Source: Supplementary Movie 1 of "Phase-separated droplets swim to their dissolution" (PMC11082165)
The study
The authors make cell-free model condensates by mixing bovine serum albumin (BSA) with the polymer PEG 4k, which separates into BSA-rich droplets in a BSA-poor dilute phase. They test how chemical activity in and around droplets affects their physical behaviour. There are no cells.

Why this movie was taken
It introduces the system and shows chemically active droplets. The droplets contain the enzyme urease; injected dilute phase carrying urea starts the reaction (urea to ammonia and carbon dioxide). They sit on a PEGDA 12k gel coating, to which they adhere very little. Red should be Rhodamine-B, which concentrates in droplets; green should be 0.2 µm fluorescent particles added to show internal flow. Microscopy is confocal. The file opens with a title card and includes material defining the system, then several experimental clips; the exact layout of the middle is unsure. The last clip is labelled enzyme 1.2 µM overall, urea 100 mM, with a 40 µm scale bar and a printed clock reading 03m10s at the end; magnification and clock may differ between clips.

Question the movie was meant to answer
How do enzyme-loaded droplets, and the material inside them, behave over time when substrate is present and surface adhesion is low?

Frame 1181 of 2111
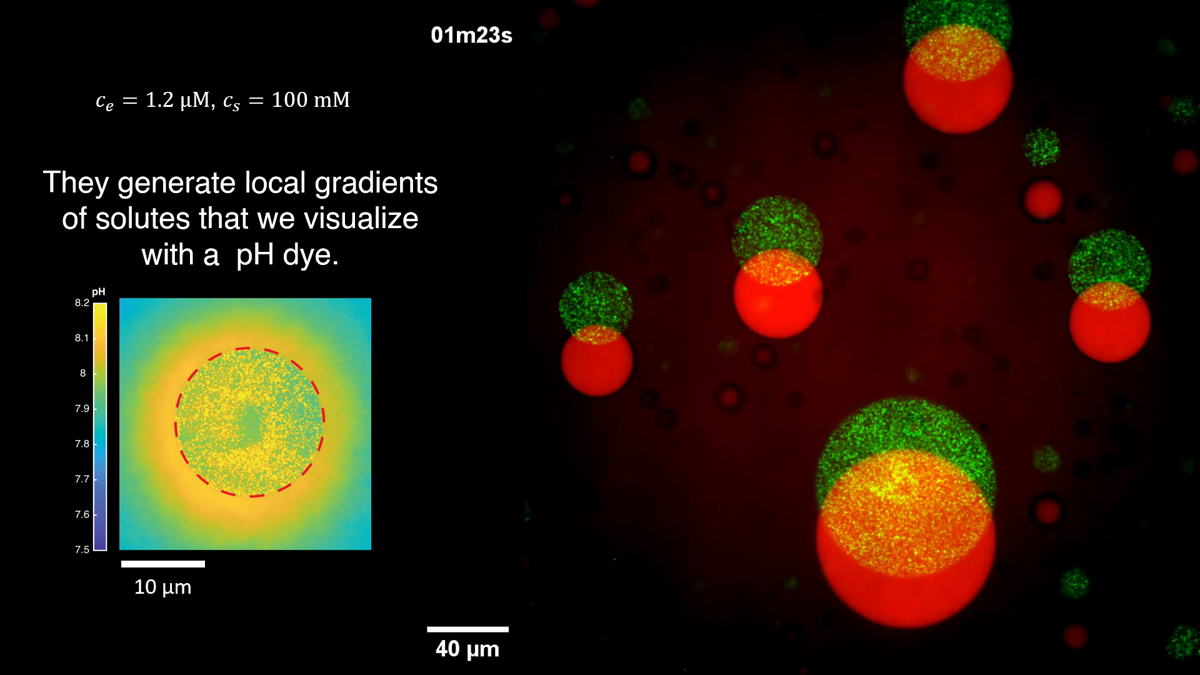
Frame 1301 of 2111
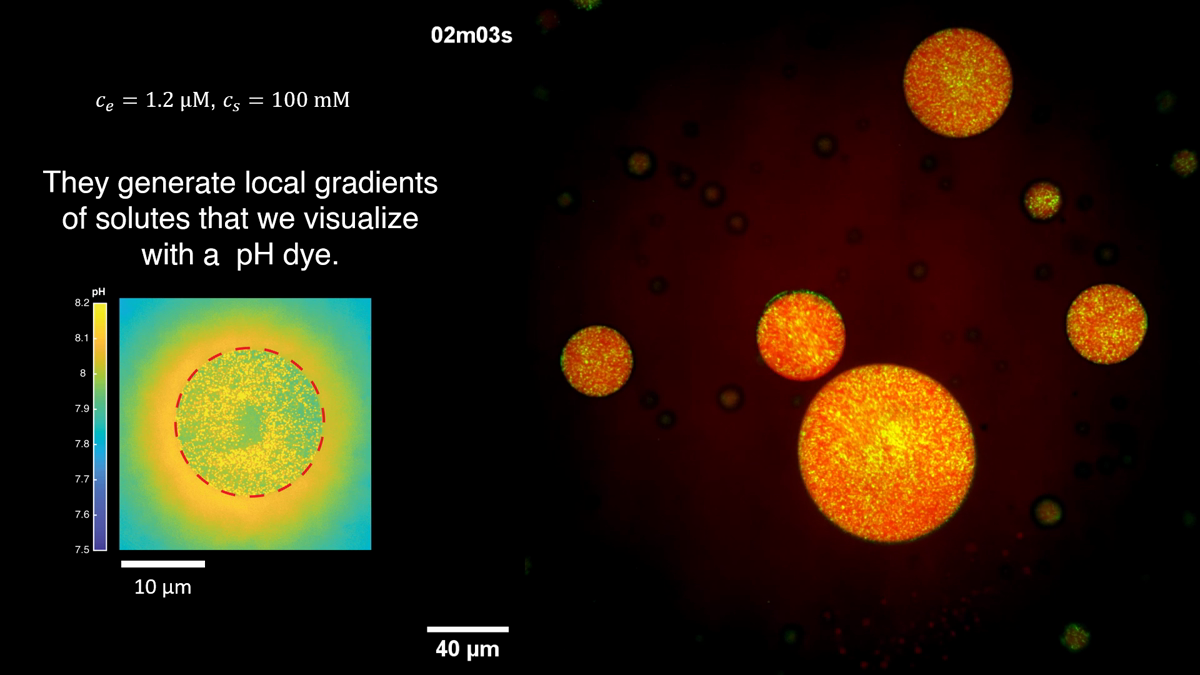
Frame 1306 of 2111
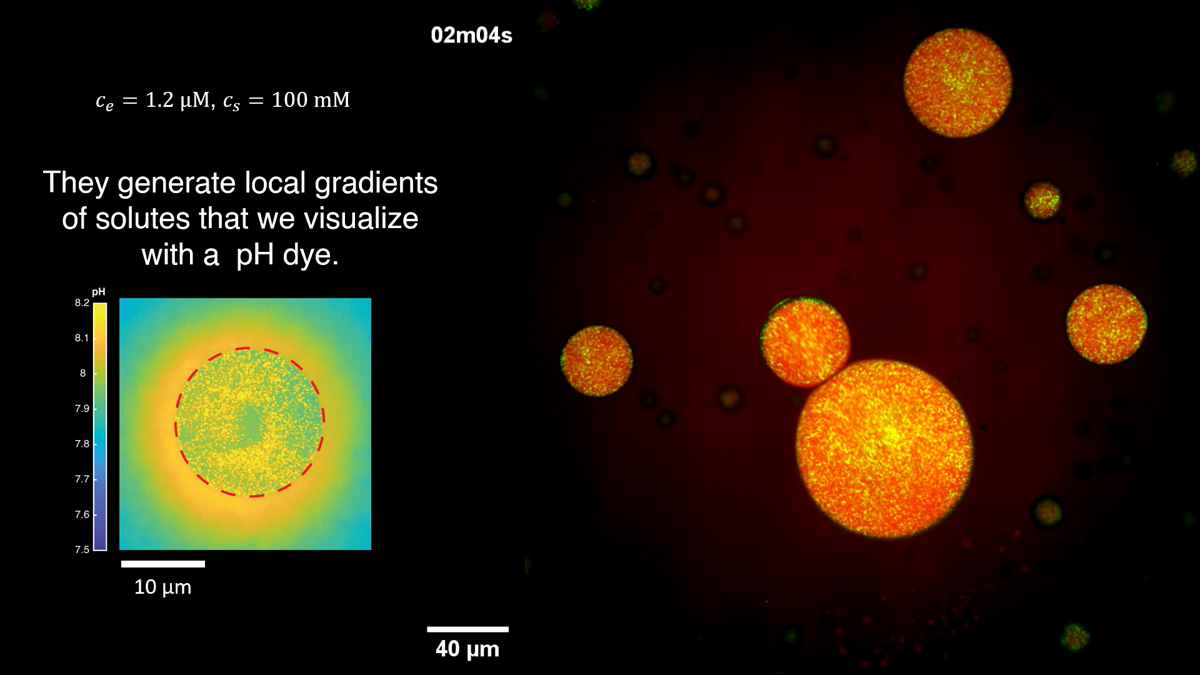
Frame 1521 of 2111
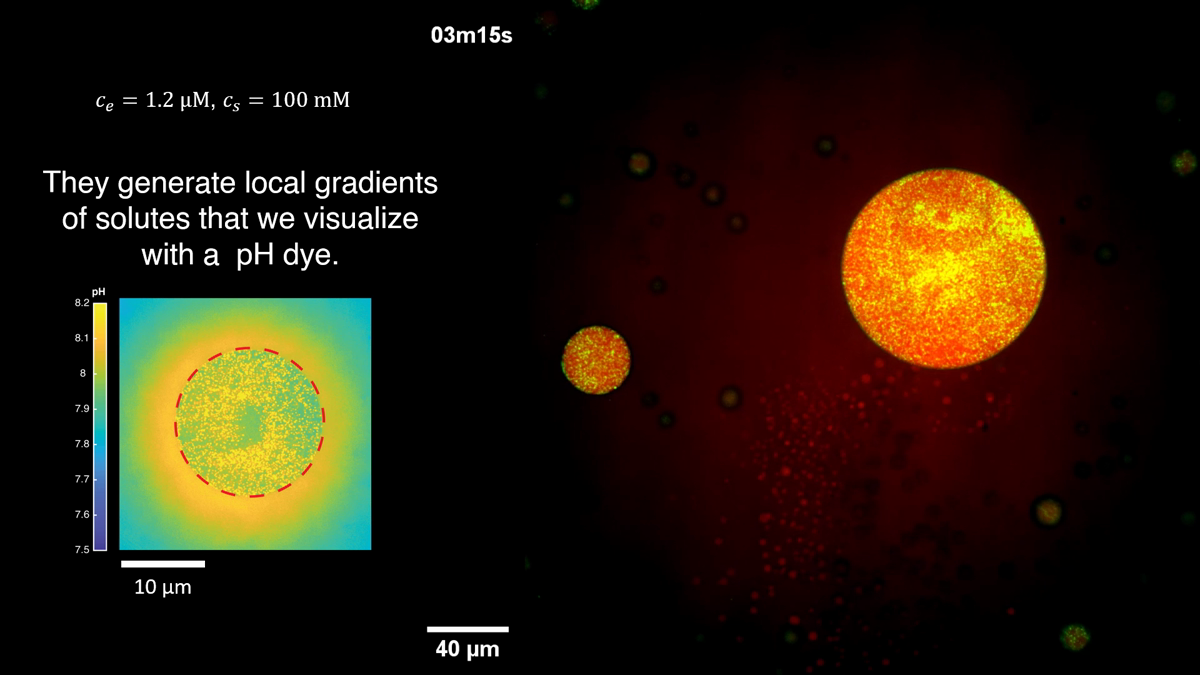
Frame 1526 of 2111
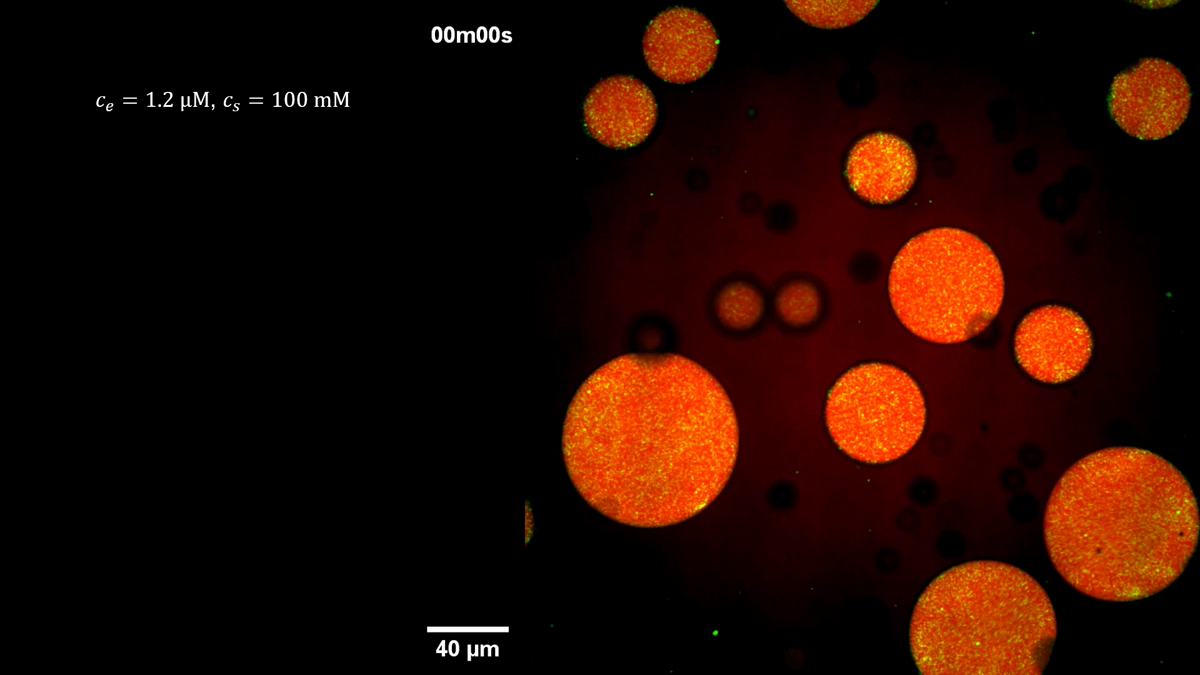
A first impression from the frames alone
Wake specks look larger near the droplet, where they should be younger. Fine dye-rich, apparently tracer-free specks appear where the droplet has passed. By frames 1504-1521, those just behind its rear look larger and sparser, while those farther back look finer and denser. The far region was vacated first, so simple growth with age would give the opposite order. Possibly BSA recondenses from a dye- and protein-rich halo whose supersaturation is highest near the droplet, or older, larger specks have sunk out of focus. Lack of tracers favours fresh condensation over shed dense phase, although tiny fragments could also lack tracers.

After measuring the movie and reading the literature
Droplets born in the wake follow the swimmer
Tiny protein droplets that appear behind a swimming droplet move toward it, so the ones near its rear need not be the youngest, but why those near ones are often larger could not be settled from this movie.

Two limits come first. There is no z-stack, so sinking cannot be tested, and my test for fusion came out negative: fusion-like events number 52 forward and 42 with time reversed.

As a urease-loaded droplet crosses clip two, dye-rich specks appear behind it. They are real: a few pre-existing spots at frame 1205, 32 detected at 1305, 166 at 1521. They are poor in the green tracer that fills ordinary droplets.

The size pattern is partly there. Specks within 20 µm of the rear are larger than those at 50-80 µm in 32 of 41 frames, including all 15 from frame 1457 on. At frames 1505 and 1521 the nearest eight average about 3 µm against 2.1 µm. Over the whole wake there is no trend. The sizes may be near resolution and the brightest specks are clipped.

The puzzle assumed that specks near the droplet are the youngest. That is unsafe, because specks move. Of 192 tracks that moved more than 5 µm, 187 head toward the droplet; the gap closes in 43 of 49 that start within 35 µm and in 33 of 143 that start farther. Speed falls from 1.6 µm/s close by to zero beyond 80 µm, while the droplet moves at 1.05 µm/s. Of 104 isolated first detections within 60 µm, 91 lie at 25-60 µm.

Why near specks are larger stays open. Fusions can be seen but do not exceed the reversed count, tracked specks do not grow at 15-30 µm, and only 6 of 192 tracks run from beyond 28 µm to within 20 µm. Specks are also somewhat larger when first seen within 35 µm, which favours the first reader's idea, though many of those are broken tracks. Dark discs in the older wake suggest sinking.

Movie S3 repeats the attraction in both stretches tested, the size order in one; clip three shows neither. The passive movies show no comparable wake in the frames viewed.

The authors already caption the core in Movie S3: new droplets condense in the wake and are attracted. Figures 1, 3, 4, 5 and 8 do not plot it. The nearest outside work, simulations in PMC11223496, predicts trailing droplets and size-independent motion. What remains is a lead: specks move about as fast as 3 satellites of roughly 20 µm radius, whereas the paper's scaling has speed rise with radius. The mechanism is untested.

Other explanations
1. Specks born near the rim are larger (higher supersaturation, first reader). For: first-seen size is 2.34-2.41 µm within 35 µm against 2.06-2.08 at 35-60 µm; isolated first detections within 15 µm are 2.64 µm, n=5. Against: few isolated births lie there (13 of 104 within 25 µm), many near 'births' are broken tracks, and isolated ones at 15-25 µm are 2.11 µm (n=8). Not excluded, about 0.25.

2. Old large specks have sunk below the plane. For: dark discs fill the middle of the older wake. Against as sole cause: in-focus specks beyond 80 µm are not smaller than those at 50-80 µm (2.19 against 2.07 µm). No z-data. Contributor about 0.5, main cause about 0.15.

3. Display widening in the bright halo. For: near specks are saturated. Against: the fits subtract a local sloping background. Main cause about 0.2.

4. Shed dense phase. Against: most specks first appear away from the rim and lack tracers. For: tiny fragments could lack tracers; pinching-off was not tested frame by frame. About 0.05.

5. Lateral drift: fixed features stay put (0.00-0.02 µm/s). Rejected. Focus drift not measured.

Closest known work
PMC11082165 (source, opened): Movie S3 reports the condensation and the attraction. Left over: counts, speeds, birth distances and the irregular size order. Its Eq. 2 has speed proportional to radius.

PMC11223496 (opened, passages), nearest outside paper: simulations of reaction-driven diffusiophoresis. Same: moving droplets leave supersaturated space where trailing droplets nucleate, follow and fuse at the source; some slowly grow on approach; velocity independent of size. Differs: theory, with the droplet material itself made by the reaction.

PMC8560906 (opened by keyword): the group's earlier active BSA/PEG droplets; no match for nucleation, wake, coalescence or dissolution.

PMC10520641 (abstract only): all-aqueous swimmer with a chemical trail; no new droplets mentioned in the abstract.

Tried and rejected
First size-distance fit took the pH inset as the droplet, redone in a check. Track ages were not used, links break near the rim. Fusion as a statistically shown cause: rejected for lack of excess over time reversal. Free green tracers as a flow probe: nearly all were static features, pinned droplets or specks. Clip 3 as a replicate: unexplained outward drift. Passive movies as a firm negative: selected frames only.

